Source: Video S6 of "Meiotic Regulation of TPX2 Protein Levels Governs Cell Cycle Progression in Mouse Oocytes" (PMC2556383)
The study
The authors examine TPX2, a microtubule-associated protein and target of the small GTPase Ran, in mouse oocytes, which build their meiotic spindles without centrioles. They change TPX2 levels by RNAi or expression of tagged protein and film oocytes through meiotic maturation.

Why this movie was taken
It is the TPX2 RNAi condition, paired with a control-siRNA movie. A prophase I-arrested oocyte was injected with siRNA against TPX2 together with cRNA encoding RFP-tagged histone H2B, which marks the chromosomes (white on black; microtubules and the cell outline are not labelled). It was held in prophase for 5 h ("siTPX2-5h"), then released from the inhibitor milrinone to resume meiosis. Wide-field fluorescence, 20x objective, single channel and panel. Images were taken every 20 min. Printed times are hours relative to germinal vesicle breakdown (GVBD, nuclear envelope breakdown); the first frame carries no label and the last reads 14 h. There is no scale bar.

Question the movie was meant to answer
How do chromosome arrangement, movement and overall shape change over time in an oocyte treated with TPX2 siRNA?

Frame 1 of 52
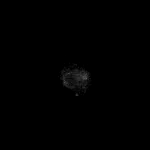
A fully grown mouse oocyte waits in prophase I with its bivalents, the paired homologous chromosomes, inside a large nucleus, the germinal vesicle. Milrinone blocks the phosphodiesterase that breaks down cAMP, and the high cAMP keeps CDK1 low. Once the drug is removed, CDK1 activity normally rises, the envelope breaks down and the chromosomes condense. Without centrioles, microtubules grow around the chromosomes and from many acentriolar organising centres, then are sorted over hours into a bipolar spindle. That spindle aligns the bivalents, moves to the cortex and segregates homologues into a polar body. In other systems, Ran-GTP made near chromatin frees TPX2 from importins, so that it promotes microtubule nucleation and activates Aurora A. Here siRNA should limit TPX2, and H2B-RFP will show whether the chromosomes can still gather, align and separate; the spindle itself must be inferred.

The oocyte has not yet formed compact meiotic chromosomes. H2B-RFP is faint and spread through a rounded region with a few brighter patches near its edge, probably decondensed chromatin and free histone in an intact germinal vesicle. With no cell outline or scale bar, some of this could be cytoplasmic histone, and I cannot identify the isolated spot beside it. By the movie's hourly labels, this frame falls about 2 h 40 min before GVBD.

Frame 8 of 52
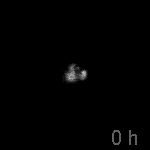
The oocyte has resumed meiosis and reached nuclear envelope breakdown, marked 0 h, and its diffuse chromatin has condensed. H2B-RFP first outlines a round, dimmer body with looser chromatin on one side, probably the large nucleolus with its chromatin rim inside the germinal vesicle. The displayed signal then rises by more than half without the chromatin region becoming smaller, which fits tagged histone accumulating in the nucleus as the injected cRNA is translated. The small outlying spot is no longer separate, perhaps gathered into the mass. The sharpest change comes in the last 20 min: the round outline is lost and the signal shrinks by about a quarter in extent into brighter, uneven clumps with a gap between them, while its total stays level. That step is therefore compaction. Rising CDK1 activity probably drives it, through condensin-mediated condensation, nucleolar disassembly and envelope breakdown.

TPX2 siRNA therefore has not blocked meiotic resumption or condensation here, though residual protein is unmeasured. Separate clumps are not yet a defect, because a spindle would have had little time to form.

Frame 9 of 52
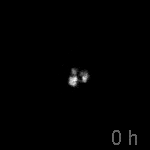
The bivalents are still condensing and remain in separate groups at about nuclear envelope breakdown, the zero of the hourly clock. The loose haze of H2B-RFP around the chromatin has largely gone. The largest group has become smaller, brighter and sharper-edged, with a dimmer cluster beside it and another group across the gap. Continued condensin-driven compaction probably explains this, because total H2B-RFP signal does not fall as the haze clears. Differences in focal depth could also alter brightness in wide field.

A faint bridge joins the two main groups, perhaps chromatin not yet resolved or a bivalent lying between them. The gap may mark where the nucleolus was. The groups shifted together, but without a cell outline I cannot tell chromosome transport from oocyte drift.

In normal mouse oocytes, microtubules take hours to gather bivalents into a plate, so this scattered arrangement does not yet reveal an effect of TPX2 siRNA.

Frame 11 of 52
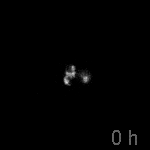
The bivalents are now moving relative to one another, and the main group is opening out instead of gathering. The compact H2B-RFP block develops a notch and then loosens into a chain of clumps with a curved end. Meanwhile, its gap from the separate group widens and the faint bridge between them disappears. Whole-oocyte drift alone could not do this, although rotation could contribute by changing the projected view.

Newly grown microtubules probably push and pull on the chromosomes, while continuing compaction makes individual bivalents easier to resolve. The separate group stays hazy around a bright core, probably because some of its bivalents lie out of focus.

In normal mouse oocytes, early microtubule growth also spreads bivalents before they align, and the paired control-siRNA oocyte disperses its bivalents in its first hour too. This dispersal about 40 min after nuclear envelope breakdown therefore cannot be blamed on TPX2 loss.

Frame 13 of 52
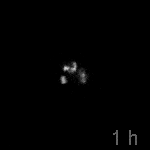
The bivalents have broken up into smaller sets that still do not gather, about 1 h 20 min after nuclear envelope breakdown. The chain of clumps parts first, releasing its curved end as a separate group. That group's trailing tip then draws in to form a compact block, while the remaining chain begins to split in two. Across the gap, the hazy group stretches into a dimmer column with two cores, its upper part approaching the chain, so chromosomes now form an arc around a chromatin-poor centre.

Microtubules probably drive this rearrangement by pushing bivalents apart, though tilting or focus could explain part of the hazy group's dimming and stretching. In normal mouse oocytes, bivalents move to the surface of an early microtubule ball and form a belt before aligning. The empty centre may reflect such a ball, or simply the former nucleolus; H2B-RFP cannot distinguish them. TPX2 siRNA has not stopped the bivalents from moving, but failed gathering cannot be judged this early.

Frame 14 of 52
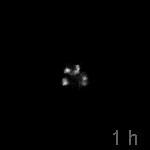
The bivalents keep their open arc around the chromatin-poor centre, but the sets within it become more distinct about 1 h 40 min after nuclear envelope breakdown. The chain that had begun to split now has a compact, bright body at one end, joined only by a dim bridge to a bent row of clumps at the other. Across the centre, the hazy column sharpens into two rounded bodies with a faint patch above them, probably bivalents moving into focus as well as compacting. The block released earlier looks less uniform, perhaps because its bivalents are becoming resolvable.

Distances between the main groups barely change, while the whole set shifts together, which could be simple oocyte drift. The earlier spreading has therefore slowed, without any gathering yet. Early microtubules may be holding the bivalents apart around the centre, as in the early belt stage of normal oocytes, so this arrangement still does not reveal a TPX2 defect.

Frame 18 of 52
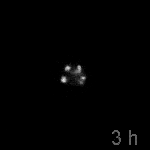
The bivalents have settled into a nearly stationary open arrangement, with no progress toward a shared plate by 3 h after nuclear envelope breakdown. The main groups stay widely separated around the chromatin-poor centre, and the small shift of the whole set could be oocyte drift. Changes are mostly within groups: the two compact blocks become rounder, and the dim bridge from one of them to the bent row thins to a tail on the row. The pair opposite moves slightly closer to that row, its lower member leaning inward, though focus and tilt could contribute.

Microtubule pushing and pulling may now roughly balance, or too few microtubules may remain to move whole groups; H2B-RFP cannot separate these. Normal mouse oocytes can still hold bivalents around an early microtubule mass at this stage, and the paired control oocyte is also still scattered at 3 h. Lack of a plate is therefore not yet abnormal, and the stall is at most a first hint of TPX2 loss.

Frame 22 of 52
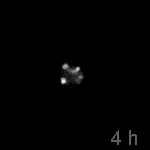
The bivalents still do not gather on a shared plate a little over 4 h after nuclear envelope breakdown, but they are not frozen, because the groups slowly shift relative to one another. The two compact blocks edge apart, while the head of the bent row sinks toward the hazy pair. The row's tail brightens and now nearly reaches the nearer block, so chromosomes line more of the chromatin-poor centre's edge. These steps are gradual, and unequal changes in spacing rule out simple drift, though rotation could contribute.

Some microtubules probably still push and pull locally without drawing all the groups onto one axis. The pair blurs and dims while the farther block brightens, most likely from tilt or focal depth rather than chromatin loosening.

In normal mouse oocytes, bivalents are often roughly organised along a forming bipolar spindle by about this time, so persistent scatter strengthens the hint of a TPX2 defect. It could still be delay rather than failure.

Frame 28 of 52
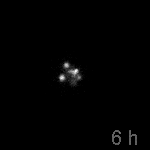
The bivalents begin to draw together slightly but still form no plate by a little over 6 h after nuclear envelope breakdown. The bent row sinks into the formerly chromatin-poor centre, approaching the farther compact block and the hazy pair. The two blocks also come a little closer, reversing their earlier separation. The pair opens early as its lower member slides inward and becomes diffuse haze.

The gathering is uneven: the blocks round up and stay isolated, and a clearer gap separates the nearer one from the row's tail. With 20 bivalents in about five bodies, each block probably holds several. Weak or disordered microtubules may be clustering neighbours and pulling the set inward without an axis along which to align it, though rotation could also shorten projected distances and lost focus explain the haze.

Normal mouse oocytes usually have a bipolar spindle with bivalents near its equator by now, so severe delay or failed alignment is increasingly likely here. H2B-RFP cannot show whether a spindle exists.

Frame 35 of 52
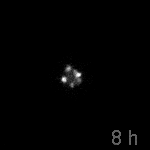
The bivalents rearrange into a broken ring of about five groups instead of gathering on a plate, now more than 8 h after nuclear envelope breakdown. The diffuse lower member of the hazy pair sharpens within about 40 min into a small, dim cluster on the rim, between the brighter compact block and the pair's other member. The bent row briefly blurs, then its inner tail shortens and swings outward until its bright head sits on the rim. The centre is thus left with only faint signal, so the inward movement I described did not lead to lasting gathering.

The ring contracts only slightly, with the blocks a little closer together. Microtubules may be holding bivalents around the surface of a disorganised mass, much like a persistent early belt, but a belt seen end-on could look similar. The other, dimmer block's late fading may reflect focus.

The paired control oocyte had a plate by 4 h and had separated its homologues by about 7 h 20 min, so the scatter here strongly supports defective congression. No homologue separation is evident; unstable kinetochore attachments could be keeping the spindle checkpoint active.

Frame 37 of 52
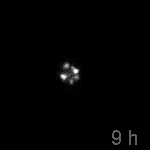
The bivalents keep their broken ring of about five groups just past 9 h, with no plate and no segregation, but the ring begins to narrow along one axis. The brighter compact block and the bent row's head hold their distance at first, then move roughly one-seventh closer in the last 20 min, as the block broadens toward the centre. The two dim groups also edge together. The ring's long dimension hardly changes, so this could be a slight rotation rather than microtubules gathering the chromosomes.

The block's new shape probably means that the bivalents inside it are spreading or turning; one widening clump is not evidence of homologue separation. The whole set also shifts, but without a visible cortex I cannot distinguish spindle-like migration from oocyte drift.

The paired control oocyte entered anaphase I shortly after 7 h, so this oocyte is now about 2 h late as well as unaligned, which strengthens the case for defective congression.

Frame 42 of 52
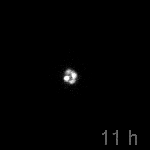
The bivalents abruptly pull together about 11 h after nuclear envelope breakdown, but into a tight ring rather than a recognisable plate. For most of the interval the ring tightens only slightly while the two dim groups close up on each other. Then, within 20 min, it shrinks by roughly a fifth in both directions. The main block and the bent row end about a third closer, neighbouring groups touch, and H2B-RFP brightens throughout. Shrinkage along both axes weakens my earlier suggestion of rotation, although a focus change may add to the brightening.

Such a fast inward step suggests that the microtubule mass holding the bivalents apart has reorganised or partly collapsed. A late-forming spindle could instead be gathering them, since a plate viewed end-on can look like a ring; H2B-RFP cannot decide. No two chromosome sets move apart, so homologue segregation is not evident. Either way, this gathering comes hours later than in normal mouse oocytes.

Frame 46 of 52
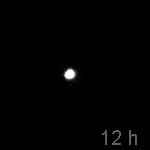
The bivalents collapse into one compact mass just past 11 h, completing the inward step that began 20 min earlier. In a single 20 min interval the ring closes, the chromatin-poor centre disappears and the H2B-RFP outline loses about 15% of its width, or a quarter of its area. The mass then stays round and intact for about an hour, with only slight changes of outline.

Microtubules that held the chromosomes apart have probably lost that support, letting them cluster, as when a weak spindle collapses. Pulling by a late spindle remains possible, because a filled plate viewed end-on would also look round. The brightening fits chromatin packing together, perhaps helped by focus, but saturation hides individual bivalents.

The mass shrinks rather than swells, which argues against decondensation into an interphase-like nucleus. No second chromosome set separates, so this movie gives no sign of homologue segregation, although separation along the line of sight would be hidden.

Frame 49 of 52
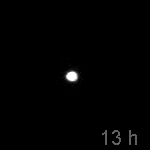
The chromosomes remain clustered in one condensed mass at 13 h after nuclear envelope breakdown, with no sign that they spread out again or separate. The H2B-RFP outline flexes only a little: a small bump appears on one side and is gone 20 min later, leaving the mass slightly oval. The long axis of this weak oval turns by about 30 degrees while its size holds, so the clump is probably rotating as a unit, with the whole oocyte or inside it, though bivalents shifting at its surface could look similar. The mass also moves only a short way, and without a visible cortex this gives no evidence of transport toward it.

This stability means the late collapse was not a brief step leading to visible anaphase. Persistent compactness fits an oocyte still in M phase with too little organised spindle to spread or divide the chromosomes, but chromatin in a degenerating oocyte can also clump, and H2B-RFP does not report CDK1 activity. A stable plate seen end-on remains possible, and saturated H2B-RFP could hide internal rearrangement.

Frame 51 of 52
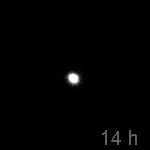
The chromosomes stay clustered in one condensed mass to 14 h after nuclear envelope breakdown, with no segregation visible. The core remains about the same size, but its long axis keeps turning in the same direction, by another 35 degrees or so in 40 min, and it shifts a short way. This continuing turn fits a single cohesive clump rotating, whether inside the oocyte or with it. Its bright core now has a wider soft fringe, which more likely reflects a change in focal depth than chromatin loosening.

The oocyte has thus held this collapsed state for more than 2 h, well past the usual time of first polar body extrusion in normal mouse oocytes. This fits a spindle too weak to spread or divide the bivalents, probably because TPX2 is limiting, although one oocyte without labelled microtubules cannot prove it and degeneration remains an alternative.

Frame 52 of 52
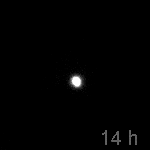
The chromosomes end the movie as one condensed mass just past 14 h, with no second set moving away and no return to a dispersed arrangement. In the last 20 min the mass keeps its size and shape but turns further, by roughly 25 degrees, and shifts by about a third of its width. The shift continues in the direction of the previous hour and is the longest step of that run. It could be oocyte drift or rolling as easily as transport of the chromosomes, since no cortex is visible for reference.

Across the movie, this TPX2-siRNA oocyte resumed meiosis and condensed its bivalents, but held them scattered in an open arc and then a ring for about 10 h before they abruptly clumped. Chromosome movement therefore persisted while visible alignment and segregation did not occur; the paired control oocyte aligned by 4 h and separated its homologues just after 7 h. The likeliest cause is too few or poorly organised microtubules with TPX2 limited, which fits its known role in nucleation and Aurora A activation. Morpholino depletion of TPX2 in mouse oocytes also mostly leaves little spindle tubulin or monopolar asters, and arrest at or before metaphase I (PMC9769001). Confirming it here would need tubulin and chromosomes labelled in the same oocyte, a measure of TPX2 and more oocytes.

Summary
A mouse oocyte normally leaves prophase I when CDK1 rises, then builds a spindle from microtubules nucleated around chromosomes and acentriolar organising centres. TPX2, freed by Ran-GTP in other systems, supports nucleation and Aurora A activation. In this siTPX2 oocyte, diffuse H2B-RFP in the germinal vesicle condensed into clumps by 0 h, so meiosis resumed. The bivalents opened into separate groups within about 1 h 20 min, slowed by 3 h and then shifted unevenly while the whole set contracted slowly, by about a quarter from 3 h to just before 11 h. Five or so bodies formed a broken ring by 8 to 9 h, tightened abruptly at about 11 h and collapsed into one condensed mass 20 min later. This mass turned slowly but stayed intact past 14 h, with no visible segregation. The paired control-siRNA oocyte was also scattered at 3 h, but had a plate by 4 h and two separated chromosome sets by about 7 h 20 min. Microtubules probably moved and held the bivalents without aligning them, then lost that support. In the companion tubulin movie of another siTPX2 oocyte, an elongated spindle forms in the first hours, shrinks from about 7 h and is a small remnant by 12 h, which fits this reading. Microtubules were not labelled in this oocyte, and degeneration could also explain late clumping.

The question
After condensing, the bivalents spread into an open arc (frames 11 to 14), remained in scattered groups with slow, uneven movements (frames 18 to 28), formed a broken ring (frames 35 to 37), contracted into a tight ring (frame 42) and ended as one rounded mass (frames 43 to 52). No recognisable metaphase plate or separating chromosome sets appeared. The movie answers clearly how the projected arrangement and overall shape changed. It answers movement only partly, because rotation, focus and oocyte drift are mixed in and no cortex is visible, and a plate viewed end-on cannot be excluded. Comparison with the control separates normal early scattering, up to about 3 h, from the failure to align afterwards. Attributing that failure to TPX2 loss still requires more oocytes and a TPX2 measurement, although morpholino depletion gives a similar arrest with little spindle tubulin or monopolar asters (PMC9769001).

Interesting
1. The ring collapsed within two 20 min steps after hours of slow contraction. The companion tubulin movie shows gradual spindle loss rather than a sudden failure, so the chromosomes may give way only once support falls below a limit; falling CDK1 activity or declining health could also contribute. I am confident of the timing, but not the cause. Labelled tubulin in the same oocyte, a cyclin B1-GFP reporter and a viability dye could distinguish these.

2. The 20 bivalents stayed in about five bodies for hours, whereas individual bivalents become visible in the control by 3 h. Chromatin associations inherited from around the nucleolus may have persisted, or weak microtubules may have clustered neighbours. Grouping is clear, but wide-field blur and focal depth may exaggerate it. High-resolution 3D imaging with centromere labels, with and without nocodazole, would test this.

3. The ring's centre stayed mostly chromatin-poor until the collapse, although the bent row entered it temporarily. A disorganised microtubule ball or a monopolar aster could exclude chromosomes, as could nucleolar remnants. I am moderately confident that the space is real and unsure what fills it. Tubulin, pole-protein and nucleolar-protein staining before and after collapse would show.

